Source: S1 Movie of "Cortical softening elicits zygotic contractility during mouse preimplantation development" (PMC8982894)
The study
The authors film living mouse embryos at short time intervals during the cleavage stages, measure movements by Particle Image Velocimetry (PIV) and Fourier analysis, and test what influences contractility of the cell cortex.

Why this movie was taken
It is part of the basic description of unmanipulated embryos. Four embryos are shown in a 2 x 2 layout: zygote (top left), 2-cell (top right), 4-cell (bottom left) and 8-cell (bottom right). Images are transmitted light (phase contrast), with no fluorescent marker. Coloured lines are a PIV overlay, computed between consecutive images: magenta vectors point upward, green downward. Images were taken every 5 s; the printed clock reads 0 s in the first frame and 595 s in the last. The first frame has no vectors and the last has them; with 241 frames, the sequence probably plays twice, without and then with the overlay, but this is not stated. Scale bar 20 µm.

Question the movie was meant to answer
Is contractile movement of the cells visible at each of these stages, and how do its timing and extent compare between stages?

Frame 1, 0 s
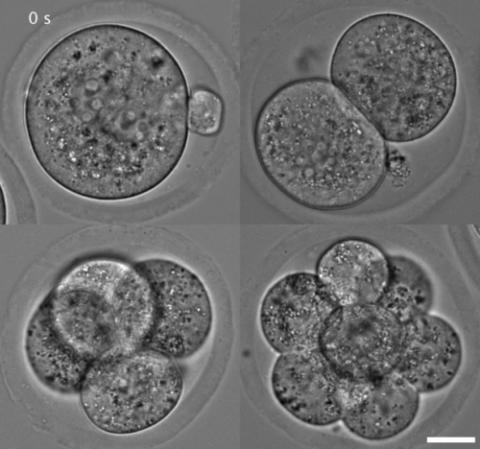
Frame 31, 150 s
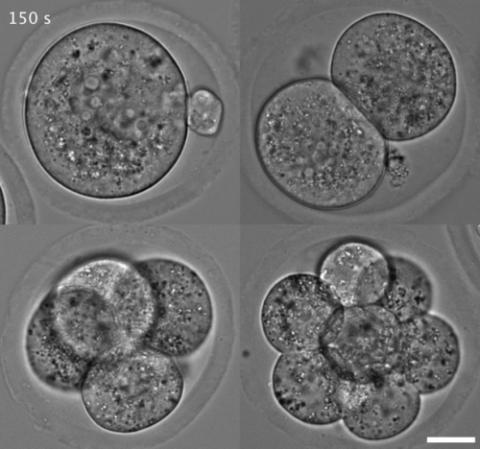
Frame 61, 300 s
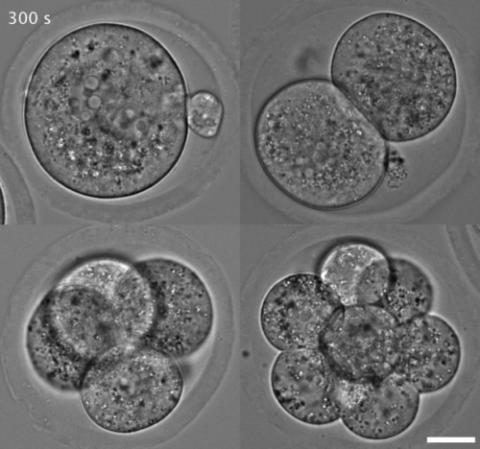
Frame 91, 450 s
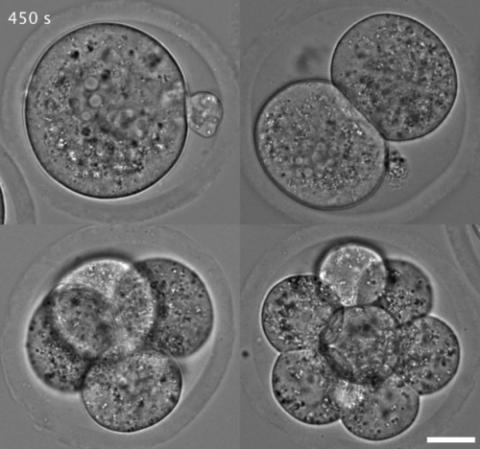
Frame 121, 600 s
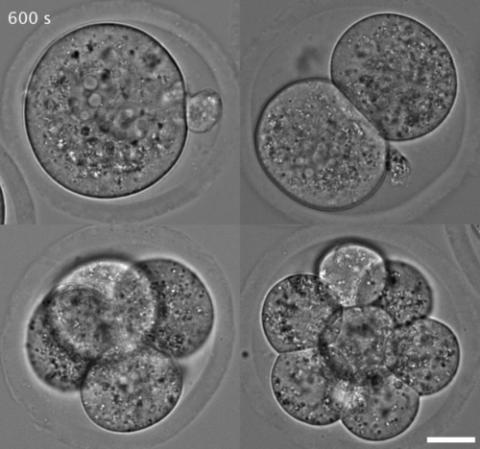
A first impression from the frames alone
Neighbouring 4-cell blastomeres hold near antiphase while a third cell slips in phase. Frames and earlier note measurements: the lowest cell reverses about every 73 s for the whole recording and the left-hand cell mostly does the opposite. The right-hand cell is in step with the lowest one early, becomes weak and irregular, and is nearly opposite by 450-595 s; its spacing was estimated near 95 s. Inference: each blastomere may run its own contraction cycle, with two cells mechanically locked and a third of different period drifting past. Passive pushing through contacts, or rocking of the embryo mixed with one active cell, remains possible. The background describes contractility per stage, not the phase relation between cells.

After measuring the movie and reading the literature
One 4-cell embryo rocks mostly together
In this one 4-cell mouse embryo, the lowest cell moves back and forth opposite to its neighbours about every 72 seconds; the right-hand cell does the same sideways for the whole film, and drifts out of step only in its up-and-down motion.

Tests the claim needs and cannot get here: myosin in each cell, separated blastomeres, and enough untreated embryos. The one that could be run, repetition, came out against it: 0 of 15 cell pairs in four other 4-cell embryos are antiphase beyond surrogates.

In the embryo itself, I tracked cytoplasmic texture in the overlay-free frames (1-121). The lowest cell reverses every 72 s and the left cell about every 70 s. They are near antiphase on both image axes, beyond phase-randomised surrogates. The upper cell, not mentioned by the reader, moves with the left cell. This part of the observation is sound, for one embryo.

The right-hand cell is the interesting part, and only half of it holds. Vertically, which is all the arrow colours show, its correlation with the lowest cell runs 0.76, 0.15, -0.01, -0.89 by quarter. That change is unlikely by chance (p 0.013), and its vertical rhythm peaks at 93 s (p 0.036). Horizontally the same cell has a 72 s rhythm and stays opposed to the lowest cell in every quarter (-0.83, -0.92, -0.67, -0.69). A cell locked on one axis and slipping on the other is not a single oscillator drifting past; as a whole vector its opposition is only weak (cosine -0.34, p 0.078).

One 72 s mode holds 77% of all motion against 66% at the surrogate 95% bound. It covers 62% of the right cell's horizontal motion and 3% of its vertical motion. The lowest cell's free rim moves in on one side and out on the other, as for a body being shifted. I infer that contracting cells push attached neighbours, as the authors told reviewers, so opposite movement need not mean opposite contraction. Area change in the lowest and left cells is nearly unrelated (-0.19), but in the lowest and upper cells it is -0.71, which may be overlap or real; and the mode survives leaving out the lowest cell, so the driver is unknown.

A shared mode beyond chance appears in one of the four other embryos (GFP); two of the four carry Fmnl3 in some or all cells.

The paper averages spectra per embryo. S4 Fig shows apparently this embryo with the two cells in opposite colours, without comment; Figs 1, 2 and 4 plot no phase. The nearest other paper opened, PMC8096435, also reports embryo-level values. What remains new is small: a phase measurement in one embryo, a possible slower vertical rhythm in one cell, and a caution that two-colour overlays show one axis only.

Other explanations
1. Separate per-cell clocks, R with a longer period (first reader). For: R dy 93 s, AR1 p 0.036, slip p 0.013 and 0.001; R divergence 93 s; R rim-shape residual 79 s. Against: R dx is at 72 s and stays opposed to B (p 0.005); R period by quarter is erratic, 76, 66, 91, 124 s; 72 and 93 s are under two frequency bins apart in 600 s. Probability 0.15.

2. Active entrainment of contraction cycles between B and neighbours. For: tight phase; B-T divergence r -0.71; B-L rim-shape PLV about 0.9 in the second half. Against: B-L divergence r -0.19; B-L rim-shape PLV 0.44 overall; not seen in 4 other embryos. Probability 0.15.

3. Stage, focus or overlay artefact. Against: opposite motion of neighbours, present in raw frames; the 2-cell panel has about 0.06 px motion against 0.13-0.27 px and no 72 s peak. Zona tracking was too noisy to measure drift. Probability 0.05.

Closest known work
PMC8982894 (source; opened): same movie, waves and period range. S4 Fig shows the opposite motion in one frame. Left as new: the phase measurement over time in this embryo.
PMC8096435 (opened by keyword): nearest other paper; 8-cell mouse embryos, same PIV-Fourier method, embryo-level period and amplitude; no phase between blastomeres in the passages read.
PMC5636809 (not opened; abstract): starfish oocyte surface contraction waves in a single cell.
PMC4445457 (not opened; opening): coordination of contraction pulses in Drosophila epithelium.
Seven searches returned no report of antiphase between mouse blastomeres; titles and abstracts in open PMC only, so weak evidence.

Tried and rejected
Zona tracking for drift: too noisy. Rigid-body subtraction makes R opposite B in dy in all quarters, but it forces the mean motion to zero and so favours opposition; not used as evidence. First rim fit on B missed the edge; refitted. Masked tracker failed once, fixed and validated. Rim dilation is confounded with translation on a partial arc. My first report called R's slip mainly a projection effect; a check showed the vertical slip is beyond chance, so this was narrowed. Five-movie limit reached; S2, S5, S6, S11 not opened, S8 opened but not analysed.

